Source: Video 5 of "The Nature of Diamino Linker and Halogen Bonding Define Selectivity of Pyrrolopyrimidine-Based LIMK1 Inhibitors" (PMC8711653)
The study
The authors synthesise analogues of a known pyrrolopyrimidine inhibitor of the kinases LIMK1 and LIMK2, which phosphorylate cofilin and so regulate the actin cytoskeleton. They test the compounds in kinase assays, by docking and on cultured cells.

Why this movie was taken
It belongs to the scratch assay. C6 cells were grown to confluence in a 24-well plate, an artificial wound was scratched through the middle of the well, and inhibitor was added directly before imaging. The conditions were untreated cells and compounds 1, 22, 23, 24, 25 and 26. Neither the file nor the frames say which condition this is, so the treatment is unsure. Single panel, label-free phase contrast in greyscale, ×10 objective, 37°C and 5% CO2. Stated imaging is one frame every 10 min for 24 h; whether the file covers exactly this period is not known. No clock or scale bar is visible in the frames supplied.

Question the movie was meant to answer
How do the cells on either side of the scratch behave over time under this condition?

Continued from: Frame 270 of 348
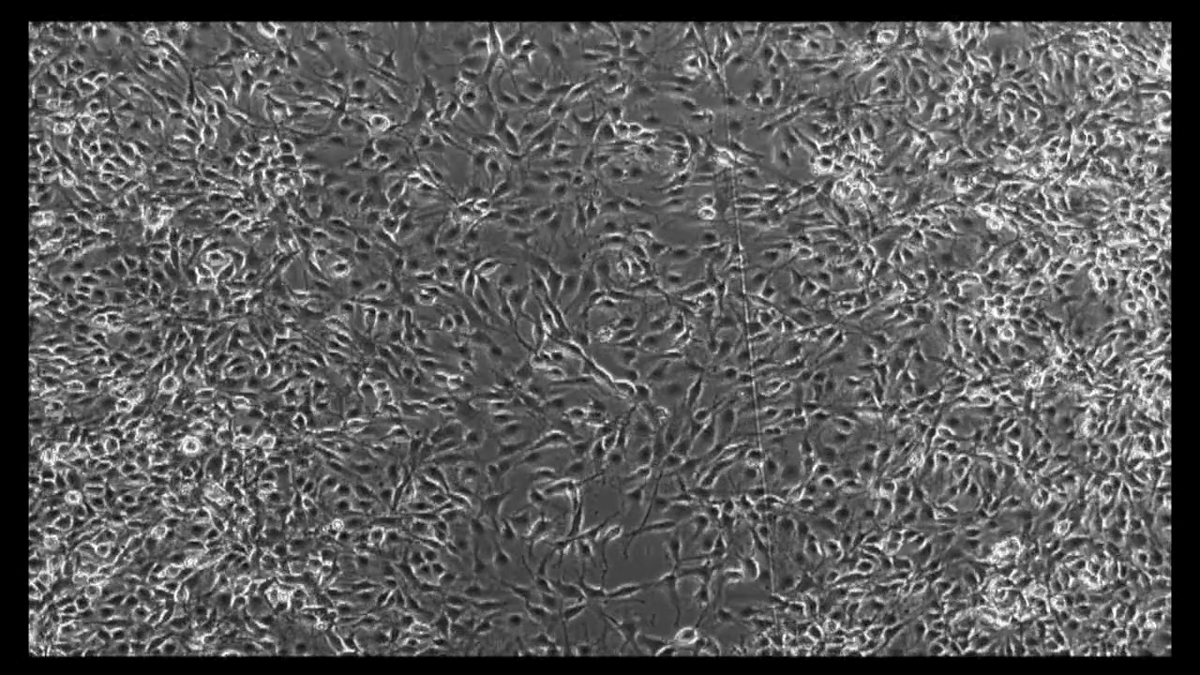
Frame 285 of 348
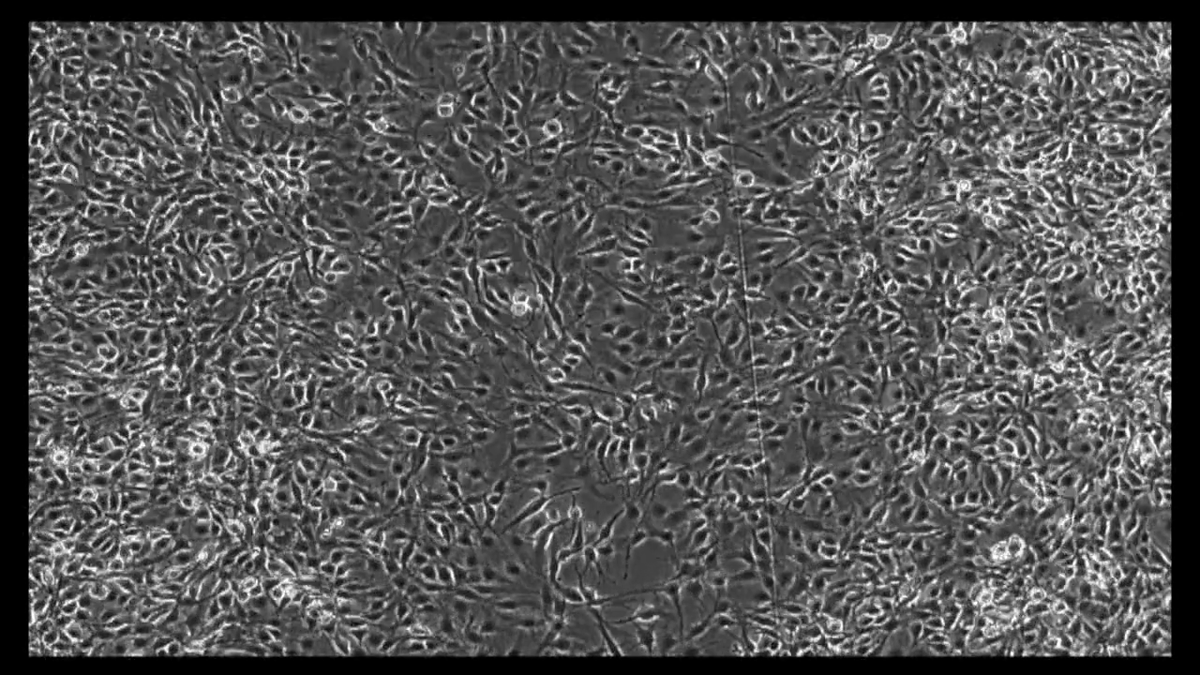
Cells in the joined region keep dividing and rearranging, so the healed strip grows more populated although the gap is nearly gone. Beside the lower pocket, a cell rounds early, becomes a doublet and then loses its brightness as the daughters probably respread, a rapid mitotic sequence. At mid-wound another round cell ends as a bright doublet, consistent with late cytokinesis. Of two rounded cells left of the lower pocket, the larger lengthens into a pair and dims, a likely division; the smaller flattens without resolved daughters.

The lower bare area shrinks as cells enter around its rim and beneath the long bridge. Slender, branched cells now divide it into a hazier upper opening, crossed by processes, and a larger clear one below. The oblique mid-wound stream breaks up into shorter, less aligned cells, perhaps because crowding from all sides removes the directional bias of free space.

Deep in the right sheet, a conspicuous thin patch narrows as neighbours move in, so the earlier loosening looks partly reversible rather than steady dispersal. The late drop in brightness affects the whole field and cannot be read as cell flattening.

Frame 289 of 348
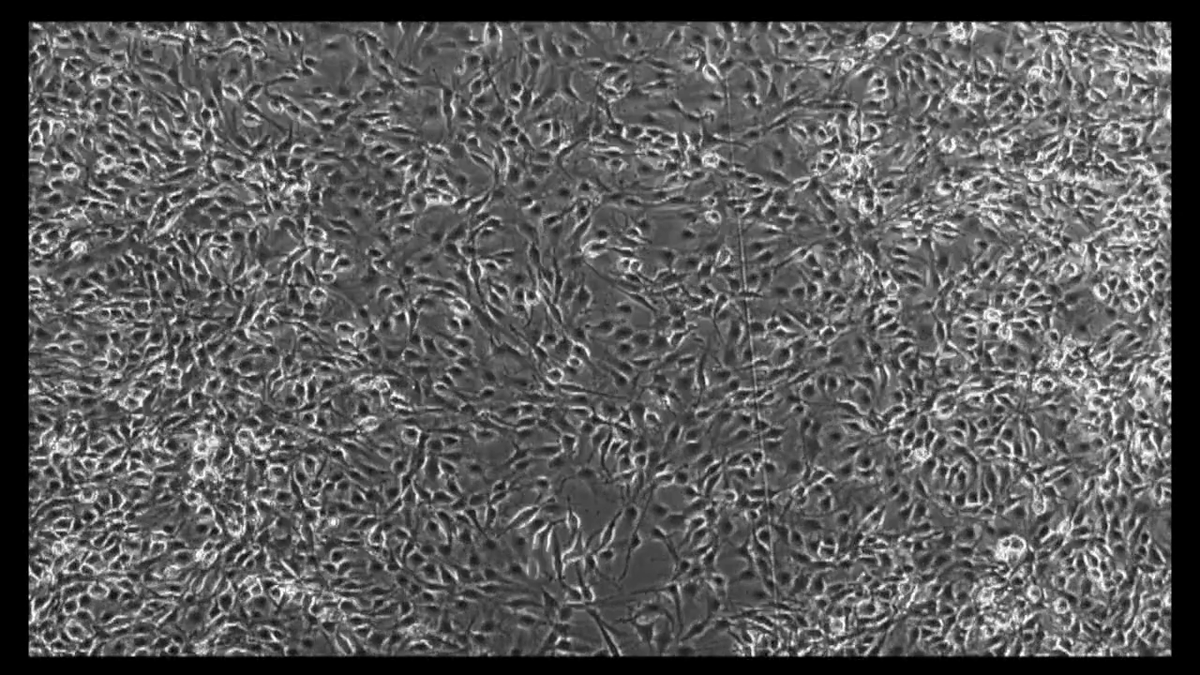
Several C6 cells in and near the healed strip return from rounding to a spread, adherent state. The bright mid-wound doublet dims and gives way to small, flatter profiles, as expected if its daughters rebuild adhesions after cytokinesis. Several rounded cells in the upper wound and upper left sheet also disappear as bright bodies. The one just above mid-wound first becomes irregular, then blends into its spread neighbours. Probably these are mostly mitotic exits, but without resolved daughters some could be temporary retraction. Only about 20 min and two new images separate the ends of this interval, so their apparent synchrony is uncertain.

The lower wound hardly changes in that time: slender, branched cells still separate two bare openings. Cells here have been filling the pocket slowly, so this is too short a wait to call a pause in invasion. Deep in the right sheet, neighbours shift but the conspicuous thin patch persists, giving no clear support for continued closure. The changing background contrast says little about cell thickness.

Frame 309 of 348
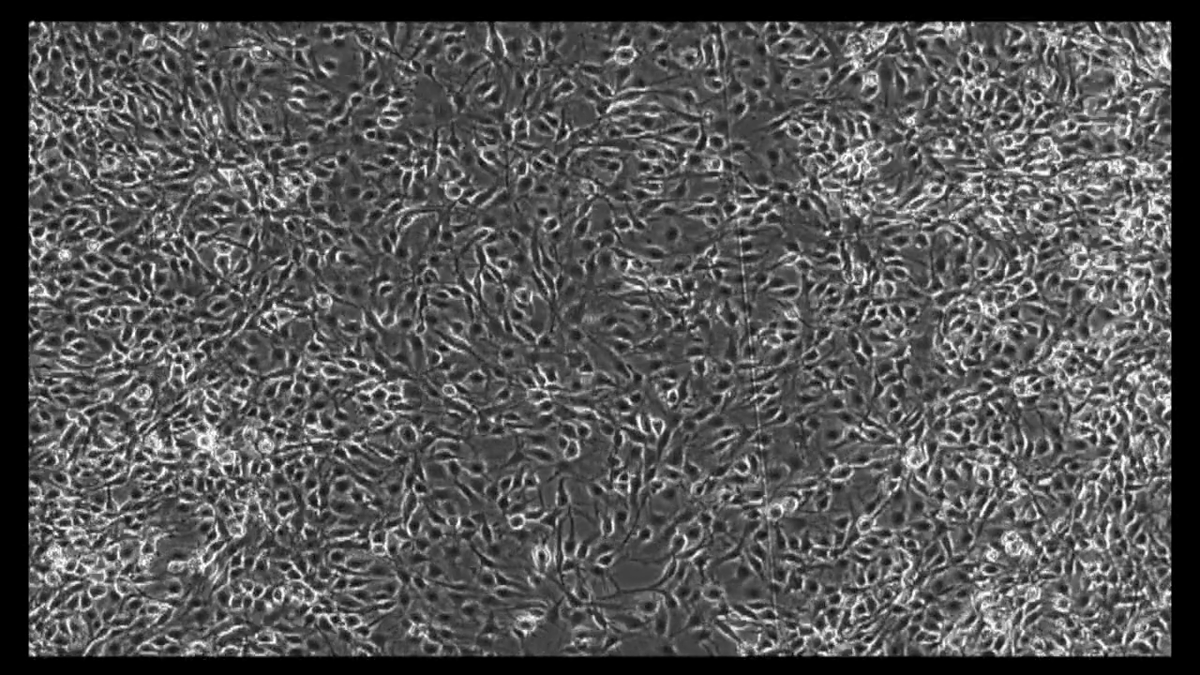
C6 cells keep invading the lower wound, and its bare area shrinks by about half. They move into the upper of the two bare openings and occupy most of it, while the lower opening shrinks but stays open, crossed and rimmed by thin processes. One or two rim cells there shorten into bright, rounded bodies, which could be mitotic entry or retraction, since no daughters are resolved. At mid-wound, a pair of rounded cells flattens around the middle of the interval and spread cells take over the sparse patch beside it, probably respreading after division combined with local migration.

Deep in the right sheet, cells gather in and around the conspicuous thin patch, which becomes largely occupied, again suggesting reversible loosening. A small bright cluster nearby barely moves and neither divides nor flattens, so some bright bodies are probably piled-up or dying cells rather than mitoses. The joined strip is now closer to its flanks in density, but remains loosely packed, with short, variably oriented cells.

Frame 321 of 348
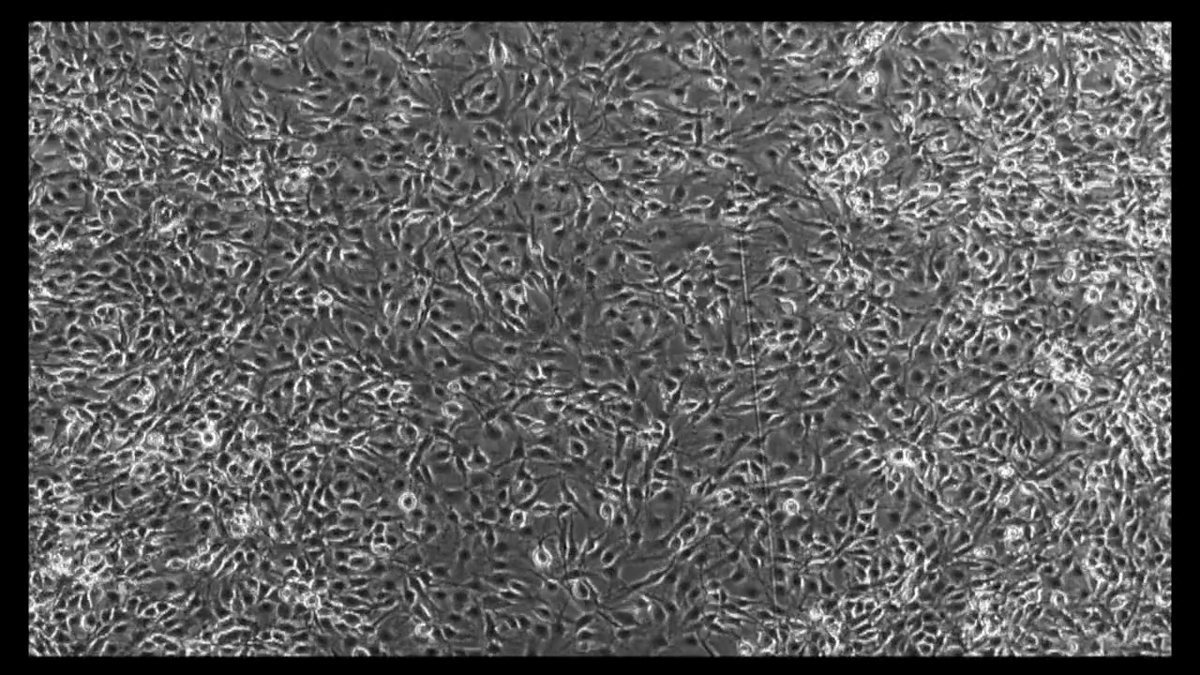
The last sizeable opening in the lower wound is now largely colonised. Slender C6 cells move in from its rim and replace most of the bare plastic with branched and spindle-shaped cells, leaving only small pockets near the field's edge. Processes already crossed this opening, so cell bodies are probably catching up with their protrusions as traction develops.

Rounding continues in and beside the healed strip. One cell left of the lower wound and another near the line on the plastic become bright and round by mid-interval and stay so. Probably they are entering mitosis, but neither yields visible daughters. A bright rim cell in the lower wound also persists without dividing; it has now been bright for roughly an hour and a half, longer than the 20-50 min of rounding in cells seen to divide, so ordinary mitosis is less likely for it.

Deep in the right sheet, cells shuffle and more rounded bodies appear, while the dense upper cluster persists. Crowding there therefore remains patchy, and the joined strip, though continuous, is still sparser than its flanks.

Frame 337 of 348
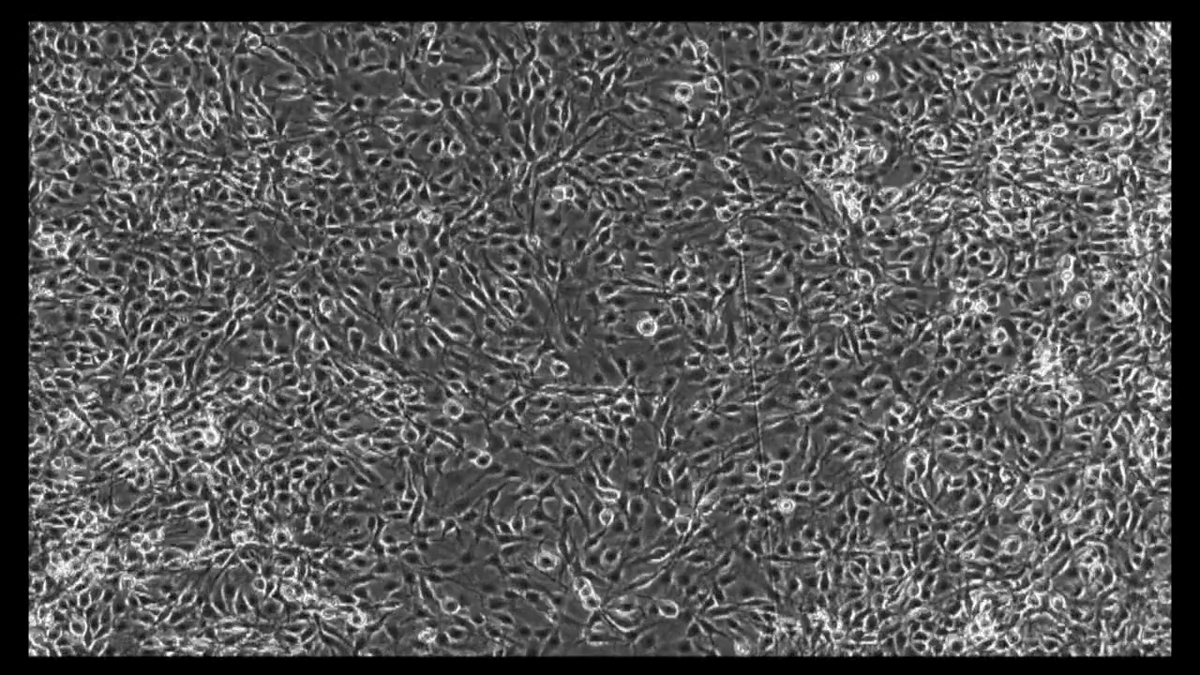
Division now does more visible work than invasion, filling in a strip that has already joined. Just left of the lower wound, one cell rounds early and ends as a tight doublet. A cell in the upper wound rounds later and also becomes paired, and beside the line on the plastic a new round cell gives way to a pair. In the lower wound itself, a rounded rim cell lengthens late on and splits into two stacked bodies. All four fit mitosis through to cytokinesis. Bright cells also round up at mid-wound and near the top, but remain single, so they are only probable mitoses.

The round cell noted earlier left of the lower wound loses its brightness without resolved daughters. The long-lived bright rim cell next to the new pair still neither divides nor spreads, which makes ordinary mitosis less likely for it.

Net filling is slow: lower-wound cells rearrange, but small sparse pockets persist. Deep in the right sheet, a smooth patch becomes clearer beside the dense upper cluster. A dark nucleus at its margin suggests one very flat, spread cell rather than bare plastic. Cells there thus spread and crowd side by side, so contact has not produced a uniform sheet.

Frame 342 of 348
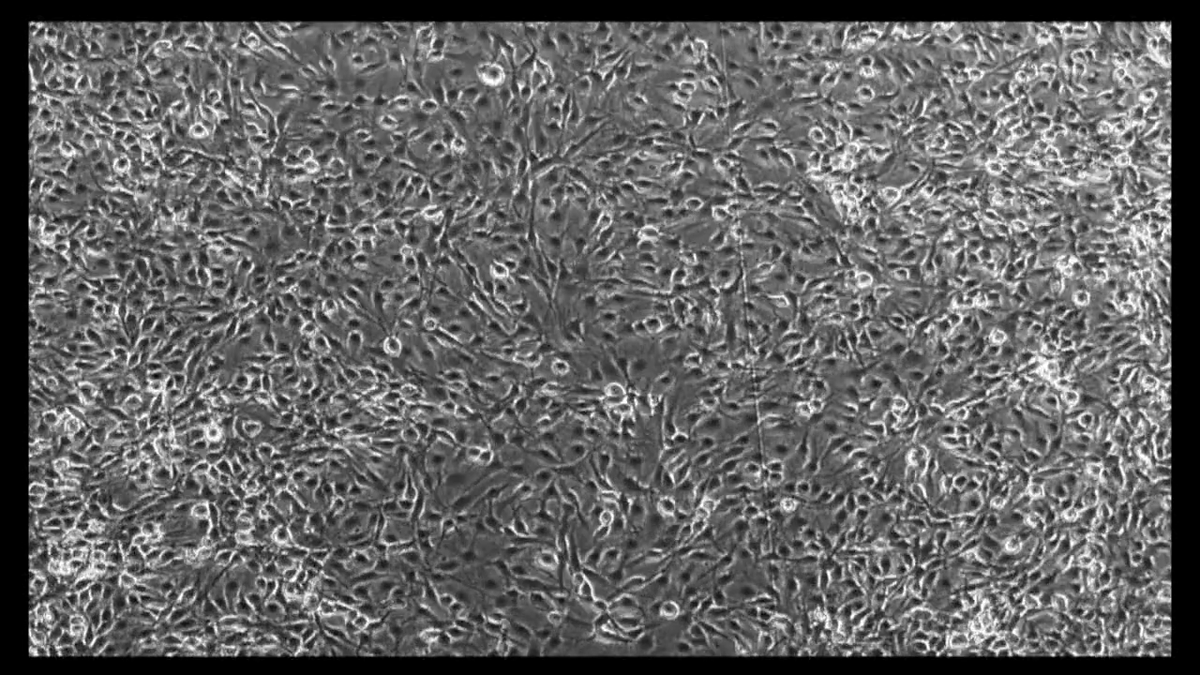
Cells in the joined strip keep cycling through division, with little further invasion. The bright mid-wound cell, only a probable mitosis before, stretches into a doublet and then dims into two small, closely spaced profiles, confirming division with daughters starting to respread. The round cell near the top also becomes paired and loses brightness, as expected of late cytokinesis. The earlier upper-wound doublet is no longer bright, probably for the same reason, and the pair in the lower wound begins to spread.

New cells round up meanwhile: a large one near the top, where an elongated cell had been, one just below mid-wound, and others in the left half of the strip. They are probably entering mitosis, but remain single. The long-lived lower rim cell still does neither.

Small sparse pockets in the lower wound persist. Deep in the right sheet, the smooth patch keeps its outline, with the nucleus still at its margin, and the dense cluster beside it stays put. This fits a flat cell holding its place rather than new filling.

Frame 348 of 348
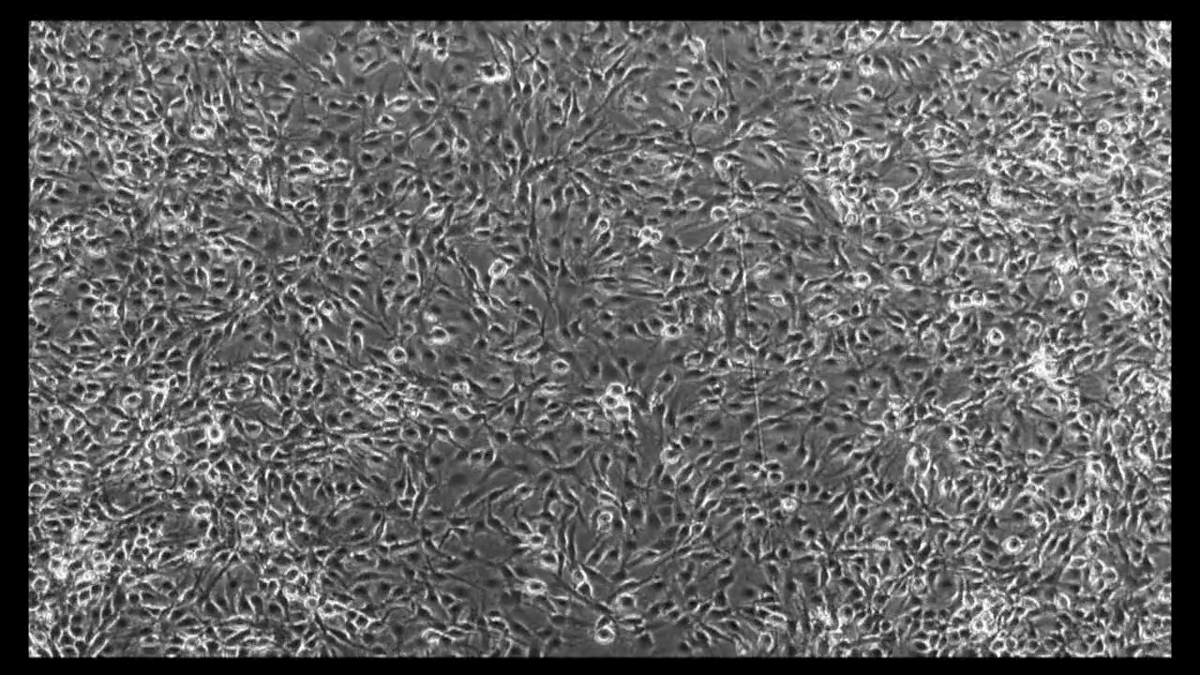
Two probable mitoses in the joined strip now proceed to division. The large round cell near the top becomes a bright doublet by mid-interval, then starts to dim. The one just below mid-wound also becomes paired, and its daughters stay tightly apposed, probably in late cytokinesis. In the lower wound, one rounded cell flattens without visible daughters, while the long-lived rim cell remains in place, dimmer but still rounded, so its fate is unresolved. Other cells round up at mid-wound, beside that rim cell and toward the lower edge, so cycling continues.

Net invasion has nearly stopped: small sparse pockets persist below, and the strip is continuous but looser than its flanks. The dense upper-right cluster looks less bright, but loosening is uncertain because the background brightens.

Overall, directed migration closed most of the gap, while division added cells from the time the fronts were still apart. If inhibitor was present, it blocked neither process completely; any slowing, or any role for LIMK, needs the matched control.

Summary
C6 glioma cells close a scratch by migrating individually in loose streams. In other work, actin assembly pushes protrusions, adhesions give traction, and cofilin, restrained by LIMK, recycles filaments. The 348 frames hold 146 distinct images, which fits one every 10 min for 24 h, so one frame is about 4 min. After a lag of about 40 min, edge cells lengthened into gap-directed spindles, and by frame 45 (about 3 h) the gap had narrowed by about a fifth. Cells behind the right front were drifting toward the gap by frame 85 (6 h). Front cells were visibly dividing by frames 129–145 (9–10 h). A long cell apparently bridged the wound at frame 155 (11 h), with a little under a third of the gap left. The upper and middle wound had joined by frame 251 (17 h), and the last sizeable opening was largely colonised by frame 321 (22 h). By frame 348, invasion had nearly stopped while divisions continued; the strip was continuous but looser than its flanks.

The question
The movie answers the descriptive question clearly for this one field: cells on both sides polarised, invaded by nearly equal amounts at a steady pace and joined. Frames 1, 45 and 155 show the advance, frame 251 the joining, and frames 309–348 the late filling. The lower right front lagged but caught up by frame 196, and small sparse pockets remained at the end. Directed spindles indicate that migration closed most of the gap, with division adding cells, though their shares were not measured. Among five other, equally unlabelled films of the same assay, three wounds also close and two keep about half and two-thirds of their gap at the end. This one therefore behaves like the freely closing group, as untreated cells or an ineffective compound would, but that does not identify it. LIMK inhibitors slowed other glioblastoma cells in earlier work (PMC4253441); whether LIMK mattered here cannot be judged without the matched control.

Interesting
1. Cells at the front and in the wound divided while it was still open (frames 129, 155, 196, 217) and after it joined (229, 270, 337, 348). Many rounded for about 20–50 min, paired and respread; one did so at the top bridge without losing the link. Division could therefore inflate apparent migration. I am confident about the resolved divisions, not their share. Tracking nuclear-labelled cells with and without a cell-cycle blocker would measure it. A LIMK inhibitor disturbed mitotic spindles in lung cancer cells (PMC4770715), so mitotic timing is worth scoring too.

2. Contact did not zip the margins together. Opposing cells seemed to cross and mingle (frames 196–251), suggesting weak contact inhibition and cohesion. Confidence is moderate, because phase contrast confuses overlap with adhesion. Differently labelled sheets, confocal imaging and N-cadherin staining or perturbation would test this.

3. Rows behind the right front drifted toward the gap, but the drift faded with depth (frame 85), and farther back crowded patches sat beside thin ones that came and went (frames 251, 309, 337). Some thin patches hold very flat cells, so they are not simply bare. Recruitment may extend behind the edge but be uneven. Confidence is moderate for the drift, low for deep loosening, because image contrast changed too. Velocity mapping, an unscratched control and viability staining of the clusters would help.

